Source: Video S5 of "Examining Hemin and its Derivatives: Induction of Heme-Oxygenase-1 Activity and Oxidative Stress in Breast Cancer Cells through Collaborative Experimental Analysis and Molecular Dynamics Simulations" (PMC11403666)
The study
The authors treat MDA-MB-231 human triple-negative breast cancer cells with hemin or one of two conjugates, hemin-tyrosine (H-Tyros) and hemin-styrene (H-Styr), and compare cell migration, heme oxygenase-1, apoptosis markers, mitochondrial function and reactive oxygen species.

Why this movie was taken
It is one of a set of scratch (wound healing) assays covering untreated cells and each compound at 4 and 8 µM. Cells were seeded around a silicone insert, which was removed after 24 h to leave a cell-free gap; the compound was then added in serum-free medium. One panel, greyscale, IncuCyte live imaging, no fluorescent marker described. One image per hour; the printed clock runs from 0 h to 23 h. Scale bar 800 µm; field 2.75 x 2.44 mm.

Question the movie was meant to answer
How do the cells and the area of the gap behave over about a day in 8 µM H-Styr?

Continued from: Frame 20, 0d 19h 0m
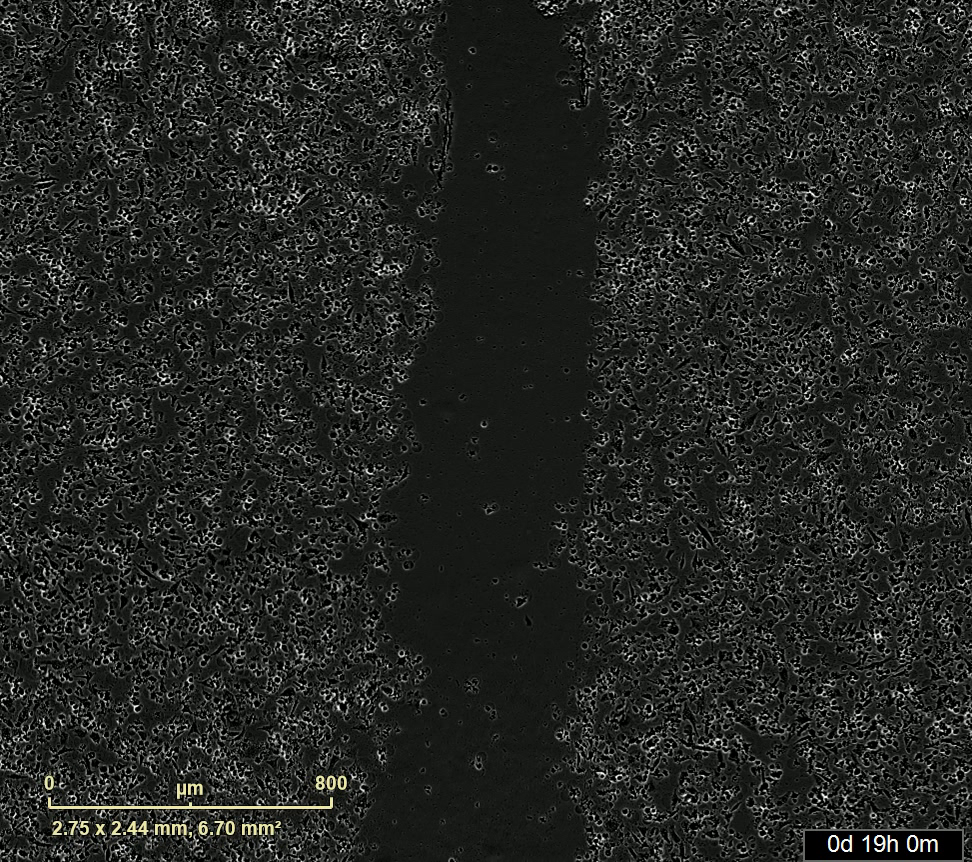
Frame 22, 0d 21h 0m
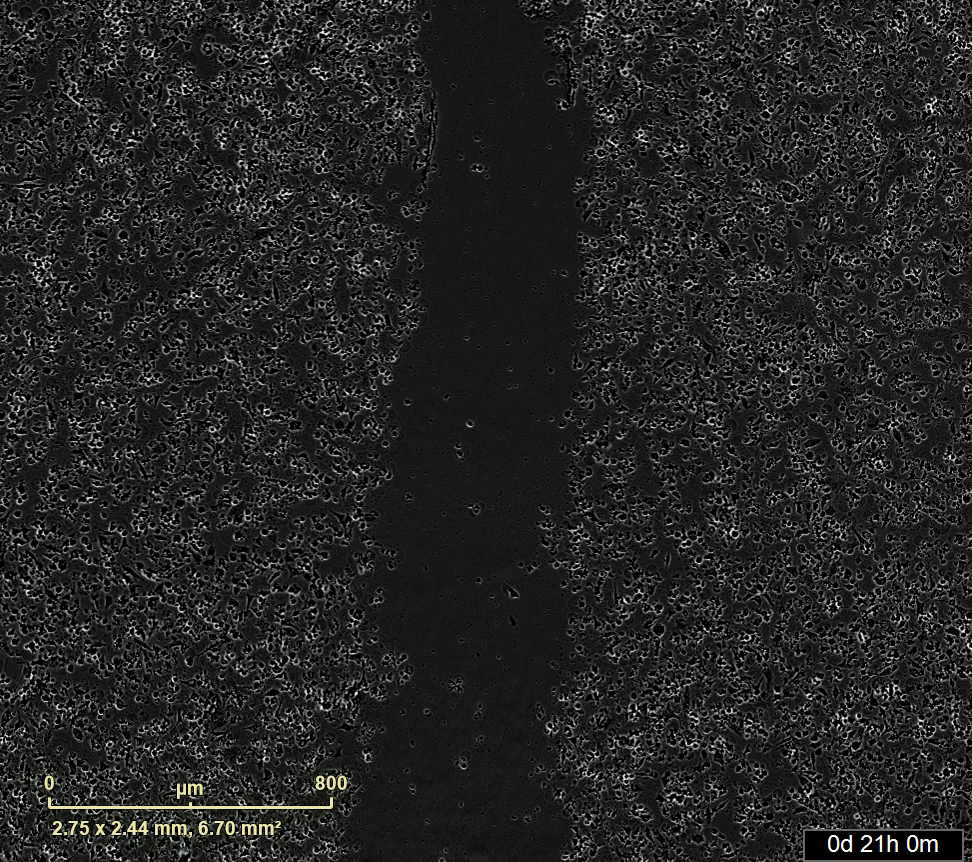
The sheets stay motionless, and an isolated dark body in the lower gap makes one abrupt move. Between 19 and 20 h it turns from its long-held orientation into an oblique, tapered outline and shifts so that its spacing from its slender neighbour widens from about 55 to 85 µm; at 21 h it looks the same. A single step within an hour, after many hours without change, is more like a partly detached cell or remnant pivoting on a tether than actin-driven crawling, although a last contraction by a living cell cannot be excluded.

The other landmarks, including the upper-gap pair and both margins, share a field shift of about 45 µm by 21 h, so the gap keeps its width. A small round group appears in the upper gap at 20 h and is gone by 21 h, consistent with drifting cells.

The bright phase halos of the sheets have weakened sharply since 17 h, while small particles in the gap stay sharply defined, so defocus is an unlikely cause. Rounded, refractile cells are probably flattening, shrinking or breaking up. Untreated cells keep their halos, which links the decline to this treated well rather than to the length of imaging.

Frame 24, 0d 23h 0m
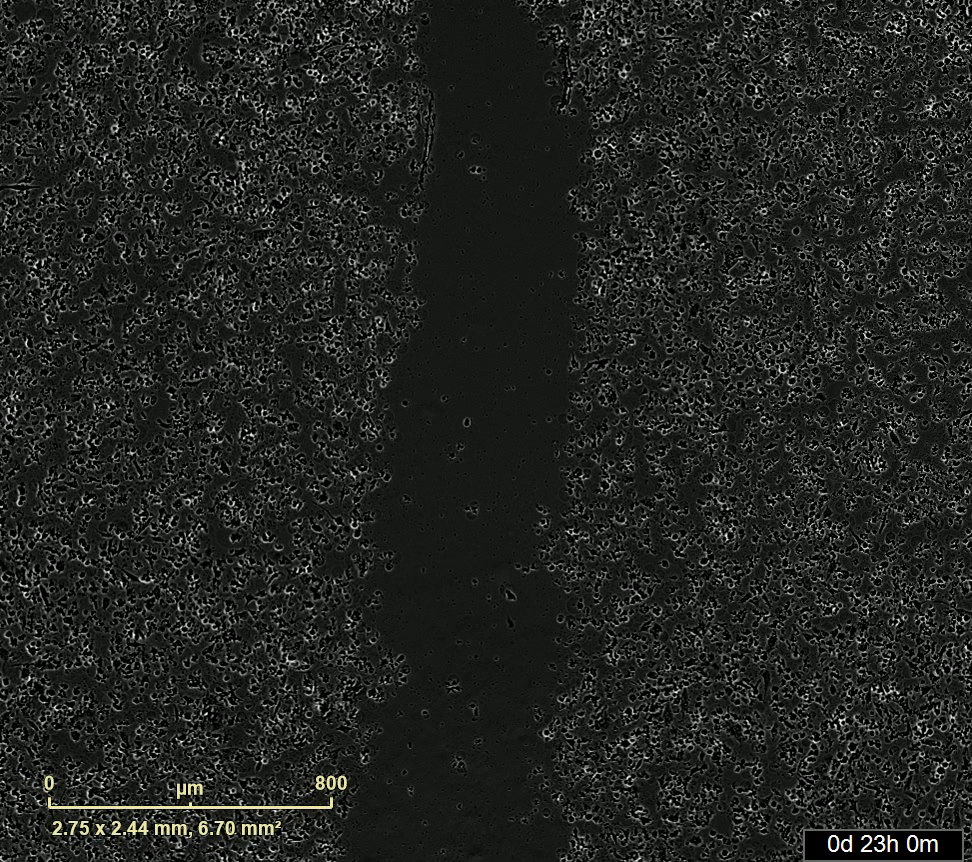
The sheets end the day without closing the gap, and their cells have almost stopped moving. Over the last two hours the margins and most gap bodies keep their relative places, leaving a mean of about 490 µm of bare substrate, essentially the width at 1 h. No invading front ever formed. Untreated cells, over the same 23 h, narrowed their gap from about 420 to 310 µm, so even the control closes only partly, but it does advance.

The dark body in the lower gap keeps its tapered shape and gains no distance from its slender neighbour, about 80 µm away, so its turn at 20 h was not the start of migration. The upper pair stays in place beside a swollen, pale remnant, and similar bubbles sit among the marginal cells.

In both sheets, the cells are small, ragged and weakly refractile, and clusters hold their positions from hour to hour. This looks like widespread injury or death, although some round cells may survive. Loss of viability could by itself stop migration, so the failure to close the gap in H-Styr should not be read as a specific block on motility. A viability marker would be needed to decide.

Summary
MDA-MB-231 cells normally close a gap by coupling actin protrusion to new adhesions, traction and rear release, mostly as individuals. Here they began to spread, then stopped moving. At 0 h, two crowded sheets held many rounded, poorly spread cells. By 3-5 h, attached cells had formed more spindles among loose round clusters, so they could still polarise, but edge cells often lay along the margin. From about 5-8 h, some marginal cells swelled into pale bubbles, edge processes were lost and the sheets changed less each hour. By 14 h spindles were scarce. Apparent steps at 17-21 h were field shifts shared by fixed landmarks, and the one abrupt turn of a gap body at 20 h was probably passive. By 23 h the cells were small, ragged and weakly refractile, and the sheets nearly static. This probably reflects widespread injury or death. The gap stayed about 490 µm wide on average.

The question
In 8 µM H-Styr the cells did not close the gap. Its mean width was about 490 µm at both 1 h and 23 h; a notch in the lower right margin filled, but elsewhere the margins held or fell back slightly. Untreated cells in the companion movie narrowed their gap from about 420 to 310 µm, so they closed only about a quarter of it. No stream of migrating cells entered the treated gap, and separate bodies within it fell from about 58 to 31. The similarity of successive hourly images of the sheets rose from about 0.26 to 0.67 in H-Styr, but stayed near 0.2 in untreated cells and below 0.3 in four other treated wells. The movie answers the descriptive question clearly. It does not show a specific block on migration, because the cells probably lost viability; with one well per condition and no viability marker, even toxicity remains an inference.

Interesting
1. Cells spread briefly and then fail. Elongated outlines rise to about 16% at 5 h and fall to 10% by 14 h, whereas untreated cells reach 18%. Handling recovery followed by H-Styr toxicity would fit. Confidence is high for the change and moderate for the cause. Repeat wells with membrane-integrity and caspase dyes, scoring shape hourly.

2. Many marginal cells become a dark fragment beside a pale bubble 30-40 µm across and stay in place. In other cell lines, swelling with large blebs in adherent cells marks lytic death (PMC6994697), but late apoptotic cells may also swell. Confidence is moderate. Test caspase, ferroptosis and necroptosis inhibitors alongside lipid-peroxidation and mitochondrial dyes.

3. Lack of closure may be a poor measure of anti-migratory action here. A well with dying cells and one with live but non-advancing cells can both keep an open gap; one other treated well stays open while its cells remain mobile. Confidence is high for that contrast. Find the highest non-toxic H-Styr dose, then track single cells at that dose.

